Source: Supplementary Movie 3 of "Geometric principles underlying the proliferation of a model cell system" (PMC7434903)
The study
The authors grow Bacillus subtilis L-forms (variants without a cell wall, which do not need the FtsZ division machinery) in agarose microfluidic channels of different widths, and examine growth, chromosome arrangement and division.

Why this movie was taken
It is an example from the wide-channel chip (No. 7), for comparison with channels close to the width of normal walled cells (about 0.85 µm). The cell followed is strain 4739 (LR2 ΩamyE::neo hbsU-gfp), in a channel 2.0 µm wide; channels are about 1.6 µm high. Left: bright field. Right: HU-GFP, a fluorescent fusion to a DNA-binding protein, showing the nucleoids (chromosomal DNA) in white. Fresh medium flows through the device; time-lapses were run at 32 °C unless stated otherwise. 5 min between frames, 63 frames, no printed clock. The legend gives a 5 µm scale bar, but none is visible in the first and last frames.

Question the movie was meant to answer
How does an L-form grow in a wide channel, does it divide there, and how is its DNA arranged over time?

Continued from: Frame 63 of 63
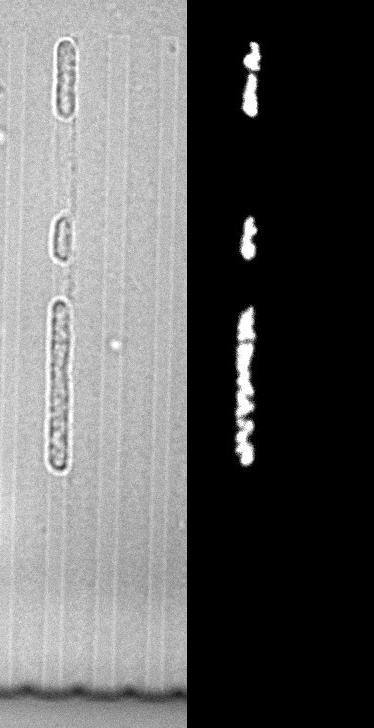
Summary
This wall-less L-form takes its rod shape from the agarose channel and grows without dividing for over three hours. It lengthens about fivefold in 170 min, doubling first in about 45 min and later in 65–110 min, while its inner end stays in place; over the first 80 min the tip advances at a nearly constant rate. HU-GFP shows many nucleoids, often staggered or side by side, that rearrange within minutes. From about 125–145 min the sides undulate, probably because membrane outpaces volume. Waists form near the inner end and at mid-cell and deepen. The bulge at mid-cell briefly flattens at 170 min, but the main neck does not reopen.

The cell separates at the mid-cell waist by 195 min. The outer daughter is gone by 200 min, most likely escaped through the nearby mouth, as the study describes. The inner daughter reseals, grows with a doubling time of about 110 min, and divides unequally by 245 min into two surviving cells. The outer of these slides toward the mouth, its contents passing through a waist that shifts inward and then holds its place, and divides unequally by 310 min. Three cells remain.

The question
The movie answers it in part. Growth is clear: the L-form elongates along the channel as a long, polyploid rod (frames 1–35). It does divide, but late, irregularly and unequally. After the first separation (frames 39–40) one product leaves the channel (frame 41), so its survival is unknown. The second (frames 49–50) leaves two cells that persist until the outer one divides again in the last frame.

The DNA is mostly disordered: zigzag and side-by-side clumps with transient gaps (frames 25, 35), approaching single file where the cell slims (frame 55). DNA crossed the neck shortly before the first separation. In the study's movie of 0.8–1.0 µm channels, by contrast, nucleoids lie almost entirely in single file with fairly regular gaps. That fits an effect of width on DNA arrangement, although these are single examples from different chips.

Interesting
1. Constrictions are not simply carried with the cell. The two mid-cell necks stay at the same place for 45 min while the tip advances (frames 30–39), and the last waist first moves inward, then stays put while the cell slides past (frames 56–62). Agarose contact may help choose division sites. Low to moderate confidence. Test: place ridges in channels, or reuse channels and map constrictions against channel position, with a membrane dye to follow flow.

2. DNA gaps and constrictions seem loosely coupled: DNA spanned the first neck before separation, yet a gap preceded the third, perhaps by chance alignment. HU-GFP signal was not visibly lost at either break, which fits DNA being displaced but cannot exclude cutting; the authors report bisected chromosomes in another wide channel. Moderately sure of loose coupling, unsure of DNA damage. Test: image every few seconds with origin and terminus labels and a RecA reporter, over many divisions.

3. The inner half barely lengthened while joined to the outer half, slimmed by about a quarter (frames 25–39) and lost HU-GFP signal just before the break (frames 37–39), then widened and grew once alone (frames 41–49). Outward flow through the open neck explains this better than friction alone. Moderate confidence. Test: photoactivate a cytoplasmic protein on one side of a neck, and cut necks by laser.

